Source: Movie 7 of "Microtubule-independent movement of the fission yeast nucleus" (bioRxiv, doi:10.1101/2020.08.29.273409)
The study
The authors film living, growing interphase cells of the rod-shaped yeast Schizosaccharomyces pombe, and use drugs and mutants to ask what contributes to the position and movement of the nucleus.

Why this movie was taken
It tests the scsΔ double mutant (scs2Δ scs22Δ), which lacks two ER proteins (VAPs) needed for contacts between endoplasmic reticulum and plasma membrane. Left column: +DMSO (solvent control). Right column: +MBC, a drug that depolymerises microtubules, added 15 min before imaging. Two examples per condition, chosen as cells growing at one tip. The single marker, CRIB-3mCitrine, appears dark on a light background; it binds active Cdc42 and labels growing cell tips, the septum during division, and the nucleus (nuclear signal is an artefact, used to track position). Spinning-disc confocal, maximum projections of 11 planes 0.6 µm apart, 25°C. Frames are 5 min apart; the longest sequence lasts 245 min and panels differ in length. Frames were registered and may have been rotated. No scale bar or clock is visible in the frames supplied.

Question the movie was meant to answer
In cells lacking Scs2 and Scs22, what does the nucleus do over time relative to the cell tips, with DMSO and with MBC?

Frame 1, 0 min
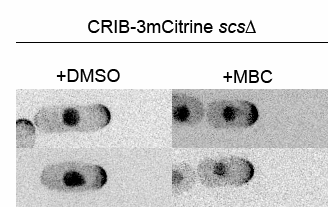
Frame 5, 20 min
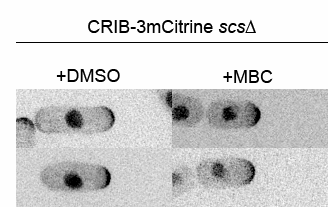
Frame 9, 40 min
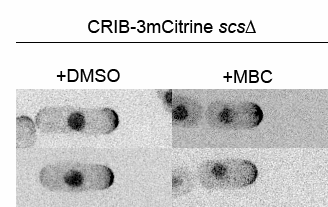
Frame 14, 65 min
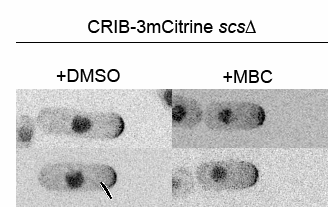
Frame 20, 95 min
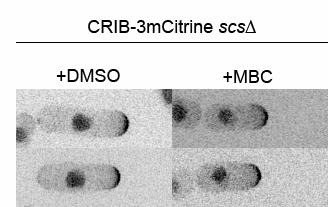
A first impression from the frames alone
The initial MBC offset is too large to have built up by lag during 15 min of drug. Seen: at the first time point both MBC nuclei are already about a third to nearly half of a diameter behind centre, and both sit at nearly the same distance from the non-growing end although the cells differ in length. At the extension rates in the following hour, 15 min of growth would move the midpoint by only a small part of this: at most about a third of the offset in the upper cell and far less in the lower. Inference: either the nuclei jumped backward when microtubules were lost, or the cells were off-centre before the drug. The cells are short and each abuts a neighbour end to end, so they may be recently divided. Post-division positioning could have left the nucleus nearer the division-side end, with recentring then blocked by MBC. If so, part of the final offset is inherited, and failure to recentre should be separated from failure to follow.

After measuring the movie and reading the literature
Nucleus already off-centre when the movie starts
In two of two drug-treated mutant yeast cells the nucleus is already off-centre in the first frame, further than 15 minutes of growth alone would leave it, and a small offset usual for this mutant plus growth plus chance position probably, but not certainly, makes up the rest.

Not testable here: where these nuclei were before the drug. No frame precedes MBC.

Seen: in 2 of 2 MBC-treated scsD cells the nucleus starts 4.4 and 5.8 px (0.55 and 0.73 um; 0.36 and 0.49 nuclear diameters) behind centre, about equally far from the non-growing edge although the cells differ in length. At first-hour extension rates, 15 minutes moves the midpoint only 1.0 and 0.7 px; the steepest early slope covers about 35% and 18%. Edge choice does not change this, and artificial shifts were read back. The lower cell was slowing, so its unseen growth may have been faster, but the DMSO growth rate for 30 minutes would still give only 2.7 px. The observation stands.

The reader's choice, a jump or a post-division inheritance, omits a simpler source. Both scsD DMSO cells sit 1.8-2.6 px behind centre at the start, and Fig. 5D plots a significant late-interphase DMSO bias. Baseline, lag and the momentary place of a wandering nucleus could add up. After 15 minutes of lag is removed, 3.4 and 5.1 px remain. Single DMSO frames reach these in 4 of 26 and 1 of 26 first-hour frames (26 and 11 of 79 overall), but 0 of 24 first-hour averaged frames reach even 3.4 px. The sum fits the upper cell fairly and the lower poorly; I put it at 60%.

Inheritance toward the division side is disfavoured: in 6 of 6 daughters of three septating scsD cells (by eye) nuclei lie toward the old ends, 3.6-5.0 um from the septum, against 3.0 um here. A later overshoot is untested.

Other movies give a pattern. At the first frame 6 of 6 MBC cells of scsD, for3D and I930A are further back than 6 of 6 of wild type, for3-3GFP and myoVD, and on average further than their DMSO partners (-4.6 vs -2.0 px). By genotype this is three against three, p=0.1. The excess over DMSO survives a 15-minute lag correction (p=0.026) but not a 30-minute one (p=0.31). A backward step is therefore possible, not shown; the upper nucleus retreats about 2 px in 45 minutes, the lower hardly, and 4 of 4 for3D/I930A nuclei do not.

Consequence, for these two cells: the starting offset is 34% and 45% of the final one. Velocity (Fig. 5C) is unaffected; late position (Fig. 5D) may mix starting offset with failure to follow in other cells, which I did not count. The paper's conclusion is not threatened. The nearest opened paper, PMC8015250, reports the late bias but not this split.

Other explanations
(a) Inherited offset toward the division side, recentring blocked (about 15%). For: both cells are near birth length (6.4, 7.0 um) and abut a neighbour; the upper neighbour's nucleus is about 23 px from the shared boundary by eye, the cell's own 24. Against: in 6 of 6 daughters of 3 untreated septating scsD cells (Fig. 6A, by eye) the nucleus is on the OLD-end side, 3.6-5.0 um from the septum, against 3.0 um here; wrong sign unless a later return overshoots. Untested: no scsD cell is followed from septum to interphase; sisterhood is not seen.
(b) Backward step at microtubule loss (about 20%). For: deficient MBC cells stay further back than deficient DMSO cells after subtracting each cell's 15-min lag (-3.64 vs -2.02 px, p=0.026); stratified permutation of raw offsets within genotype 2 of 216. The upper nucleus retreats about 2 px in 45 min (24.0 to 21.7 from the boundary). Against: with a 30-min lag the difference is gone (-2.68 vs -2.02, p=0.31); the lower nucleus changes little (boundary slope -0.008 [-0.021,+0.005], own-edge slope -0.017 [-0.028,-0.004] px/min); 4 of 4 for3D/I930A MBC nuclei drift forward (+0.011 to +0.029).
(c) Lag alone in 15 min needs 0.59 and 0.77 px/min, 4 and 8 times that measured in the first hour; rejected for both cells.
(d) Edge definition or tip blooming: changes of about 0.7 px; rejected as the whole cause.

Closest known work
Nearest opened: PMC8015250 (published version of the source, passages read): same strains, late-interphase offset in MBC and small DMSO bias. Left as new: measuring the t0 offset in 2 scsD MBC cells and splitting it into baseline, lag and remainder, plus the t0 comparison across display cells. PMC10112971 (opened, passages): larger nuclear excursions in mitochondrial mutants give off-centre nuclei and asymmetric division; different mutants, no MBC test of nuclear position in the passages read. Abstracts only: PMC7814194 (actin-dependent displacement of mitotic nuclei), PMC10173738 (control of centring). PMC2169469 (Tran 2001) could not be opened, so older MBC observations are not excluded.

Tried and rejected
Measurements against my reading. Genotype-level test of the t0 pattern: exact p=0.1 (3 vs 3), so the cell-level p values overstate it. 1 of 6 deficient DMSO cells (for3D upper) is as far back in px as the least offset deficient MBC cell, and as a fraction of length 1 of 4 wild-type/for3-3GFP DMSO cells too (wild-type lower, -0.052 vs -0.047). Edge ranges overlap: for3D lower MBC -3.5 to -3.9, wild-type lower MBC down to -3.6. myo52D was left out of the competent group because half its cells move aberrantly (15 of 29); including it strengthens the contrast (p=0.0002), so omission did not create it. scsD and myoVD were filmed on another microscope than the rest. The scsD MBC cells are shorter (51, 56 px) than the scsD DMSO cells (67, 77), so scsD alone is not length-matched; for3D/I930A MBC and DMSO overlap (63-75 vs 58-75 px). for3D upper DMSO tracking failed late; only the first 12 frames were used for fluctuation. My earlier '12-28% of DMSO frames' came mostly from later, longer cells: 0 of 24 in the first hour. Missing and impossible here: imaging through drug addition; Movie 4 not opened (five-movie limit; displacement imposed).

